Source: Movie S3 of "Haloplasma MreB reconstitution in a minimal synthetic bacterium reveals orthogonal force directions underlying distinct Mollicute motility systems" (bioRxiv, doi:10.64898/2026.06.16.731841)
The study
The authors put genes for MreB, a bacterial actin homolog, from the wall-less bacterium Haloplasma contractile into the minimal synthetic bacterium JCVI-syn3B, which also lacks a cell wall. They test what different sets of these proteins do to cell shape and behaviour.

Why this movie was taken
It gives examples for the authors' sorting of cell behaviour into numbered types. Five panels sit side by side, labelled Type I to V from left to right. The label syn3B-Halo7 (all seven Haloplasma mreB genes inserted) is printed in panel I and appears to apply to I-IV; panel V is labelled B1-A1 (two of the genes). Live cells were viewed in a tunnel slide in buffer with 0.5% methylcellulose, apparently by phase contrast; there is no fluorescent marker. The printed clock runs from 0.00 to 0.23 s over 8 frames (about 0.03 s apart); it is unsure whether it applies to every panel. Scale bar 5 µm, printed in panel I.

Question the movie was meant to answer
Does the shape or position of any part of each cell change over the clip, and how do the five panels differ?

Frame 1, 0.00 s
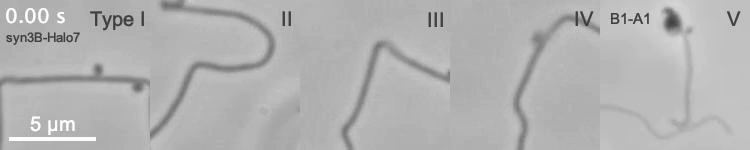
The cells here are a minimal bacterium, JCVI-syn3B, whose only boundary is a membrane. It normally grows as small, roughly spherical cells (PMC9710875), because without a wall little opposes membrane tension. These strains also carry MreB proteins from Haloplasma, a wall-less relative with contractile appendages. MreB uses ATP and polymerises into filaments that typically bind the inner membrane and can curve it (PMC3163269). In walled bacteria they guide wall synthesis; in swimming Spiroplasma, MreBs help switch the handedness of the helical body. With no wall to build, MreB here could act only by stiffening or bending the membrane directly, and the clip asks whether it also moves it.

At the start, the syn3B-Halo7 cells are long, fairly even threads running past the panel edges, so something probably holds them against rounding up. The longer Movie S5 shows that II, III and IV are one and the same long cell at three moments, III just before IV and II about four seconds later. Type I is straight, carries small round bodies and makes an apparent sharp corner at one end. Type II makes a smooth hairpin and a kink, III a sharp corner, IV an arc with a small dark body on it and a kink lower down. Straight stretches meeting at tight bends suggest local differences in curvature, perhaps in the MreB scaffold. The B1-A1 cell has a dense body joined to a thinner thread whose hooked free end touches or overlaps a second, wavy thread. One frame cannot separate fixed bends from moving ones, or active bending from Brownian motion.

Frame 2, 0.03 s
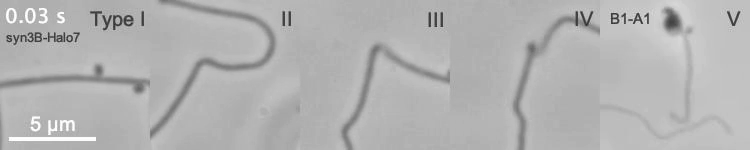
The Type IV cell bends sharply within about 0.03 s, and the bend is already on the move. Its smooth arc breaks into a step beside the small dark body, which shifts about 0.7 µm along the cell toward the lower kink, while the rest of the arc and that kink stay nearly in place. So the cell deforms locally rather than drifting as a whole. This is too quick for growth. A change of curvature or twist in existing MreB filaments, or an elastic snap releasing stored strain, would fit better. Thermal motion of an untensioned thread usually gives smoother bends, but one interval cannot exclude it. A dark body that keeps its place in the fold while the fold moves is more likely cell turned along the optical axis, perhaps a tight loop, than attached material.

The Type II cell's kink shifts by roughly 0.4 µm toward the hairpin, whose tip holds. Type I bows slightly, and Type III's corner shifts about 0.25 µm as its arms adjust. The B1-A1 thread lifts its hooked free end by about 0.3 µm and starts to pull clear of the wavy thread, which stays put, so this cell moves as well.

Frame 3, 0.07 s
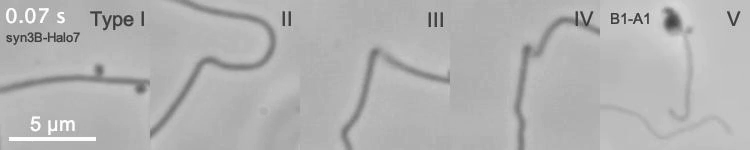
The Type IV cell's fold deepens: the step becomes a narrow notch as the top of the upright arm swings about 0.3 µm away from the arc, and the leg joining arc and notch lengthens by about 0.4 µm while the far arc holds. So cell is being added on the arc side of the fold rather than the fold closing on one spot. Two successive intervals in one direction fit a progressive local change in curvature, as MreB filaments might impose, though passive recoil remains possible. The small dark body is still the fold's apex, favouring cell turned along the optical axis over attached material.

In Type III, the rounded corner tightens to a point and drops about 0.2 µm, and the adjoining arm sags. The arm is faint beside the corner, probably because it tilts out of focus there, so the cell may be twisting as well as bending.

Type I tilts and its end corner leaves view; Type II's kink advances only about 0.2 µm. The B1-A1 thread raises its free end a little further and now ends in a clear hook apart from the wavy thread, so the two only touched or overlapped.

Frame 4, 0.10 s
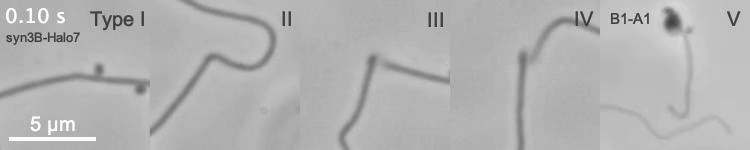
The syn3B-Halo7 cell in Type IV passes its fold along itself: the dark apex moves about 0.6 µm down the upright arm and the leg on the arc side lengthens by about 0.45 µm. The lower kink disappears at the same time, leaving the upright arm a straight rod, so these bends are not fixed features of the cell. The link at the notch fades, probably because that short stretch tilts out of focus. Measured from a round body fixed to the same cell elsewhere in Movie S5, the fold is getting farther along the cell, which speaks for a bend moving through the cell.

In Type III, the corner moves another 0.4 µm or so as the sagging arm straightens, and the stretch joining them nearly vanishes while the tip darkens. The cell probably begins to loop out of plane there rather than breaking.

Type I's gentle bow becomes a slight angle, and Type II's kink shifts about 0.4 µm toward its hairpin, whose tip holds. MreB filaments changing curvature or twist in one segment could swing stiff arms about such bends; Spiroplasma kinks also travel along the body. The B1-A1 cell's hook tightens slightly and rises by about 0.1 µm.

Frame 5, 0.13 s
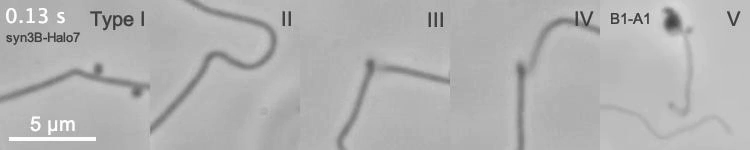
The Type IV fold keeps travelling along the cell. Its dark apex moves about 0.6 µm down the line of the upright arm, which stays straight; the faint leg of the arc extends by a similar amount, while the far arc holds. One arm gains length as the other loses it, as expected if a bend passes through successive segments, perhaps as MreB changes curvature or twist there. At about 18 µm/s in this interval, this is the same order of speed as Spiroplasma kinks, about 10 µm/s (PMC6244147). The round bodies on this cell in Movie S5 serve as landmarks: the fold moves away from them while they hold still, so lengthwise sliding of the whole cell through a fixed bend is unlikely.

Type III's corner shifts about 0.3 µm as both arms swing and straighten; its tip darkens into a knob and the faint link partly reappears, supporting a continuous cell. Type I's shallow angle sharpens into a hinge, from about 17° to 29°, as both arms drop. Type II's kink rounds slightly. The B1-A1 cell's hook rises by another 0.2 µm and narrows, so its free end is being drawn up toward the dense body.

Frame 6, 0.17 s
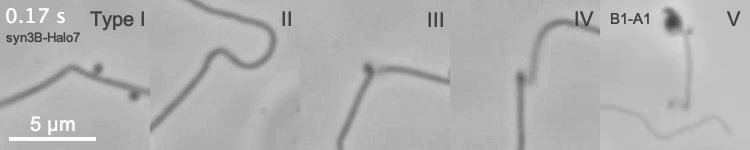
The B1-A1 cell now changes form at its free end: the simple hook folds over, its lowest point rising about 0.3 µm as the tip turns down, so the end begins to curl on itself. The dense body and the wavy thread stay still, which argues against flow or drift.

In Type IV, the apex advances another 0.4 µm or so down the line of the upright arm, in the same direction as before. The faint leg lengthens by a comparable amount and swings nearly parallel to the arm, while the far arc holds. Repeated intervals of matched shortening and lengthening strengthen the travelling-fold reading.

Type I bends further, from about 29° to 43°. Its hinge moves about 0.3 µm, mostly sideways as both arms steepen; its distance from the nearest round body grows by only about 0.2 µm, too little to show a bend moving through the cell. Here the cell mainly becomes more curved in one place, perhaps as MreB there changes curvature.

Type II's kink again moves toward the hairpin and rounds. Type III's lower arm straightens, leaving its dark tip as a knob beyond the now continuous bend, probably a small out-of-plane loop.

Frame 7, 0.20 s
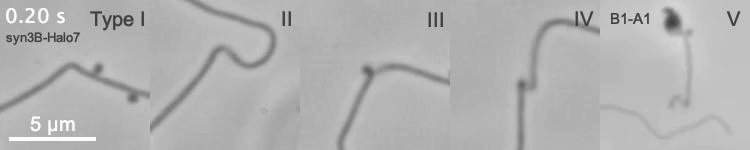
The Type IV cell keeps passing its fold along itself. The apex advances about 0.4 µm down the line of the upright arm, while the adjoining leg lengthens by roughly 0.4 to 0.5 µm and the far arc holds. Another matched step in the same direction argues against random thermal bending. MreB filaments could produce it by changing curvature or twist in successive segments. The leg darkens toward its lower end, so the cell there has probably returned toward the focal plane and part of the apparent lengthening could be lost tilt. The two sides now lie almost parallel, with a short link between them.

The B1-A1 cell goes on curling its free end: the end now arches over and points down beside the thread, and the fold at the bottom of the thread rises about 0.2 µm and darkens, as if the cell were doubling up there.

Type I's arms steepen around the hinge, from about 43° to 51°, and the hinge nearly keeps its distance from the nearest round body. Type III's arm arches slightly beside its persistent knob. Type II's kink advances another 0.2 µm or so toward the hairpin.

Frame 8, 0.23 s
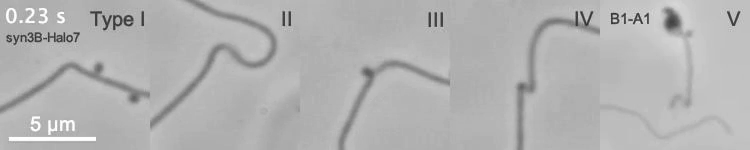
The Type IV cell's fold nearly stalls. Its apex advances only about 0.1 µm, against roughly 0.4 µm in each of the previous two intervals, and the adjoining leg lengthens by a similarly small amount while swinging parallel to the arm. The link between them darkens into a distinct step, so this short stretch has probably returned toward focus. The slowing could mean that MreB's change of curvature or twist has paused, but stored elastic strain running down would look the same.

In Type III, the bend rounds and its arch rises beside the knob, which now sits against the side of the lower arm. The knob has darkened steadily since the start while the stretch from it to the lower kink has shortened by about 1 µm, so cell length has probably been drawn into a small loop, although tilt or a shift of that kink could contribute. Type II's kink rounds and its long arm bows slightly, while Type I holds still. The B1-A1 cell's curled end keeps its arch beside the thread.

Over the clip, the syn3B-Halo7 threads form, move or loop their bends, whereas the B1-A1 cell draws its free end up by about 1.2 µm and curls it. Because II to IV are one cell, these are different acts of the same MreB set, and the single B1-A1 cell cannot tie its curling to its two MreBs.

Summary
JCVI-syn3B has no wall, so membrane tension should round it up. The syn3B-Halo7 cells are nevertheless long threads, probably supported by MreB filaments under the membrane. Matching against the longer Movie S5 shows that II, III and IV are one cell at three moments and that the printed clock is right for these panels; it is not confirmed for I and V. This cell changed shape within a quarter of a second, far too quickly for growth. Type IV's arc broke into a notch whose dark apex moved along the cell from the first interval, adding about 3.3 µm to one side by 0.23 s (about 14 µm/s on average) before nearly stalling. Type III's corner tightened and shifted, then darkened into a knob beside a rounded bend, probably a small loop. Type II's kink moved about 1.7 µm toward its hairpin, whose tip held. Type I went from almost straight to a hinge of about 50°. The B1-A1 cell drew its free end up by about 1.2 µm and curled it beside the thread. Filaments changing curvature or twist locally could do this; stored elastic strain could contribute. Flow or drift is unlikely, since nearby objects stay still.

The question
Yes: parts of the cell change shape or position in all five panels, and differently. Type I forms a curve where the cell was straight (0.00 to 0.20 s, fastest from 0.10 to 0.17 s), then holds. Type II displaces an existing kink along the cell (0.00 to 0.23 s) while its hairpin tip stays. Type III turns a corner into a knob that is probably a loop (0.07 to 0.23 s). Type IV moves such a dark fold along the cell (0.00 to 0.20 s). Type V, the B1-A1 cell, rolls up its free end, most clearly between clock readings 0.13 and 0.20 s. This agrees with the authors' classes: curve formation, curve displacement, loop formation, loop displacement and rolling up. Differences between panels are not differences between strains: II to IV are one cell, and the authors report all five types in B1-A1 cells. The movie shows what moves, not what drives it; their figure legend lists intervals of 0.03, 0.25 or 1.5 s, so the speeds of I and V stay open.

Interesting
1. The Type IV fold moves through the cell rather than the cell sliding through a bend. In Movie S5 a round body fixed to this cell barely moves, while the path from it to the fold grows from about 5.5 to 9.3 µm across the Type IV episode; Type II's kink likewise moves about 2.4 µm away from an attached clump. Confident of the travel, unsure of the mechanism. ATP depletion or a tested MreB inhibitor would show whether it is active.

2. The dark knob of Type III becomes the dark body of Type IV about 0.1 s later in Movie S5, then travels along the cell, so it is not material stuck at one place. A tight out-of-plane loop fits best; a moving bulge is not excluded. Moderately sure. Fast three-dimensional membrane imaging could decide.

3. Bending concentrates at a few points between nearly straight arms, and those points can move, so fixed weak spots are an unlikely explanation for them. A local, switchable state of the MreB filaments is a better guess; the authors' tomograms of B1-A1 cells show a filament ribbon under the membrane on the curved side. Functional fluorescent MreB fusions could test whether filaments differ at the moving bends.

